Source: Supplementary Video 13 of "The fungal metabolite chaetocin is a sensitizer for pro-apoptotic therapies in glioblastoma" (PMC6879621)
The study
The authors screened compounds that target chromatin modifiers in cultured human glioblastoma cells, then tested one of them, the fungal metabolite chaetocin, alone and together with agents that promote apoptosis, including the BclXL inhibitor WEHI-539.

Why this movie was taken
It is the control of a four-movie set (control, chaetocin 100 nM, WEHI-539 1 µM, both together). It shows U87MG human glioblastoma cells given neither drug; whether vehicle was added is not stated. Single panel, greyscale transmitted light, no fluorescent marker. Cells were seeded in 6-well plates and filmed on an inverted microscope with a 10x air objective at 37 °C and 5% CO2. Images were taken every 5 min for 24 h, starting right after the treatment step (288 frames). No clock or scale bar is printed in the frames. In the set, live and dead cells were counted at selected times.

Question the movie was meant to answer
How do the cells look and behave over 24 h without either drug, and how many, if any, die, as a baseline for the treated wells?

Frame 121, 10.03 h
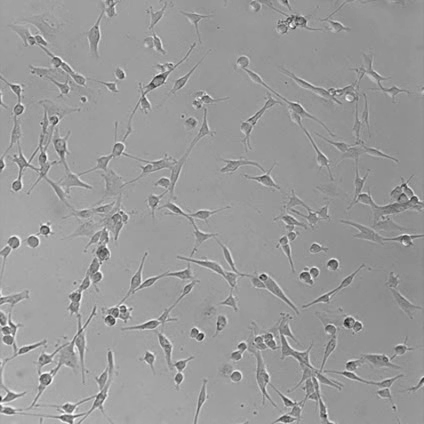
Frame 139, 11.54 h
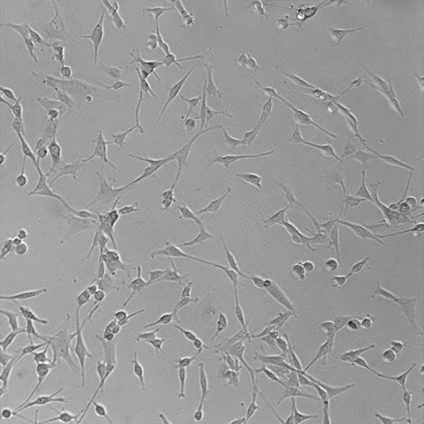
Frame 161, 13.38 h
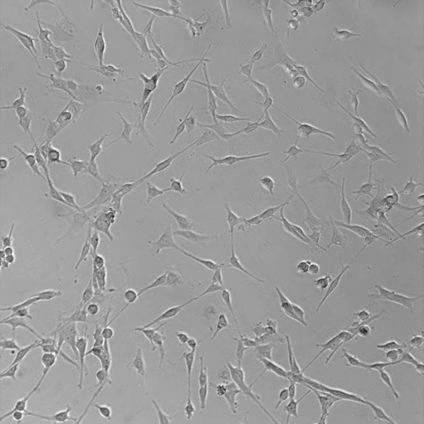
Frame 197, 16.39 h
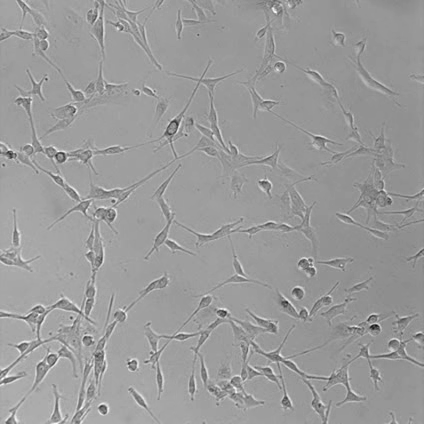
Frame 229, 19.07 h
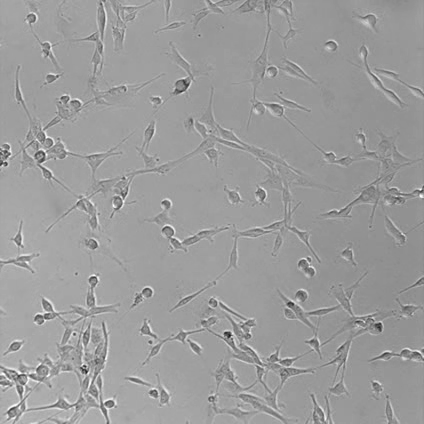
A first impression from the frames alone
Two nearby long-rounded cells leave the round state within about 15 minutes, one by fragmenting and one by returning to a single cell. Frames show: one cell is round from about 11.2 h and fragments at 17.39 h. The other is round from about 12.2 h, blebs from 17.64 h, is a single sphere again by 18.15 h and is flattening at 19.07 h. They lie within a few cell widths of each other. Established knowledge: prolonged mitosis can end in death or in slippage without division, and BCL-2 family activity biases that choice. Inference: these could be spontaneous mitotic delays with opposite fates, the branch a BclXL inhibitor would be expected to shift. The near coincidence in time may be chance, a shared disturbance, or one cell acting on the other through the crowded mass. Mitosis itself is not shown, and a hidden daughter is possible.

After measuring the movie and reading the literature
Two stalled round cells, opposite ends, probably coincidence
In an untreated glioblastoma culture, two neighbouring cells stayed round for five to six hours; one broke up and appeared to die, while the other bubbled violently and flattened again without a visible division, and nothing shows that their close timing is more than chance.

Two things cannot be tested here: whether the round cells were in mitosis, as there is no chromosome marker, and whether BclXL inhibition shifts their fate, as no reliable count across wells was possible. What follows is shape and timing.

Both cells are as described (2 of 2). A is round for about 6.1 h, breaks into granules at 17.39 h and stays a dark, shrinking body. B is round for about 5.4 h, blebs from 17.56-17.64 to 18.06 h, is a smooth sphere at 18.15 h and flattens from 18.90 h. The 15-minute coincidence is of onset only; B re-spreads 1.5 h after A breaks up.

Blebbing in this line is not death. Cells C and D, round for about 0.5-1 h, bleb as violently and become two spreading cells (2 of 2). B most resembles a mitotic exit that came late and left one visible cell. Its radius was 6.0 px before and 5.0-5.5 px after, against 2.75-4.25 px for lobes of three splitting cells. The margin is thin: an exact halving predicts about 4.75 px, and B reads 4.5 px at 226. A hidden daughter remains possible.

B's outcome is one of several. Of 7 resolved long-rounded exits here, 2 break up and stay dark, 3 become two bodies, and 2 (B and P) become one sphere. In control Video 9, one cell blebs and re-spreads singly. With WEHI-539, 2 of 2 examined cells re-spread, at least one as two halves; that says nothing about a drug effect.

The coincidence rests on one pair. Shuffling exit times gives p = 0.084 for ten exits, 0.14 for the seven clear ones, and 0.23 when C and D are added; of nine variants one reaches 0.034, uncorrected and post hoc. No focus, stage or intensity jump occurs then. Chance is the simplest account.

The source paper reports only cell counts for this set (Fig. 3k-l) and bulk cell-cycle fractions (Supp. Fig. 8); nothing on mitotic fate appeared in the passages searched. The nearest opened paper, on drug-arrested glioma cells, shows long blebbing and undivided exit, with about 50 min to segregation in U251 controls. Death-slippage competition and its bias by Bcl-xL are established.

What is left is a new instance in an untreated control and a practical caution: a blebbing cell in a snapshot need not be dying. Histone and caspase markers would decide.

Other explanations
Non-mitotic rounding (loose attachment, stress) for at least one cell: about 0.3. For: no chromosomes visible; many objects stay round for hours in all three movies, P blebs before its smooth phase. Against: smooth sphere, sudden bleb phase and re-spreading match C and D, which form two cells.
B divided and a daughter is hidden: about 0.2. For: crowded site, radius ratio 0.83-0.92 falling to 0.75, 3 of 7 long-rounded exits give two bodies. Against: the flat cell beside B is already there at 210; measured lobes of splitting cells are smaller.
Slippage versus failed cleavage in B: cannot be separated.
Neighbour coupling or local shared cue: about 0.1. One pair only. Time-shuffling p = 0.084 for 10 exits within 15 min/40 px, 0.14 for the 7 clear exits, 0.23 with C and D added. Nine variants ranged from 0.034 to 0.28; the single one below 0.05 (20 min/60 px, with the ordinary divisions C and D added) is uncorrected and picked after seeing the data. It would not survive correction, but it is the one result in favour.
Field-wide disturbance (focus, stage, light jump): about 0.05. No step at 205-214. Chronic light stress lengthening mitosis is untested; it is known for fluorescence imaging (PMC10620154, abstract only).

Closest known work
Nearest opened paper: PMC8306299. Control U251 glioblastoma cells take about 50 min from rounding to segregation; with an M2 agonist they arrest, bleb for long and over 50% exit without segregating. Same: glioma cells, prolonged rounding, blebbing, exit without division. Differs: drug-induced, U251 in the time-lapse, about 22 h arrest.
PMC3006339 (opened): death and slippage compete stochastically and independently in drug-arrested cells; accounts for opposite fates.
PMC5008013 (opened): in taxol-arrested RKO cells overexpressing Bcl-xL, 500 nM WEHI-539 shifts fate from slippage to death in mitosis. Supports the general remark, not this movie.
PMC10764939 (opened; abstract): BCL-XL times mitotic apoptosis; BCL-XL and BCL2 suppress apoptosis also in unperturbed mitosis.
PMC4868679 (abstract only): Mcl-1 as mitotic death timer.
Left as new: only that such stalls and both kinds of ending appear in an untreated U87MG control (2 cells here, P, and R in a second control). No hit reported neighbour-coupled exit.

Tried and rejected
Automatic round-cell detector and linker: finds A and B but breaks in crowds and follows debris and out-of-focus spots in Videos 9 and 15, so no rate or drug comparison is claimed. Texture-burst ranking found P, Q and #11 but missed A and B in its top 16, so it failed its own positive control and its silence means nothing. First radius fit returned no daughter detections; repeated with hand-placed centres. Shared focus or stage jump: rejected. Neighbour coupling: 1 of 9 shuffling variants below 0.05, uncorrected; not supported. 'Blebbing means dying': rejected, since C and D bleb and give spreading cells (2 of 2). 'Long rounding ends without division' as a general rule: rejected, 3 of 7 give two bodies. Exits #19, #20, #24 were used in the 10-exit test but are not clearly resolved, so they are left out of the 7.

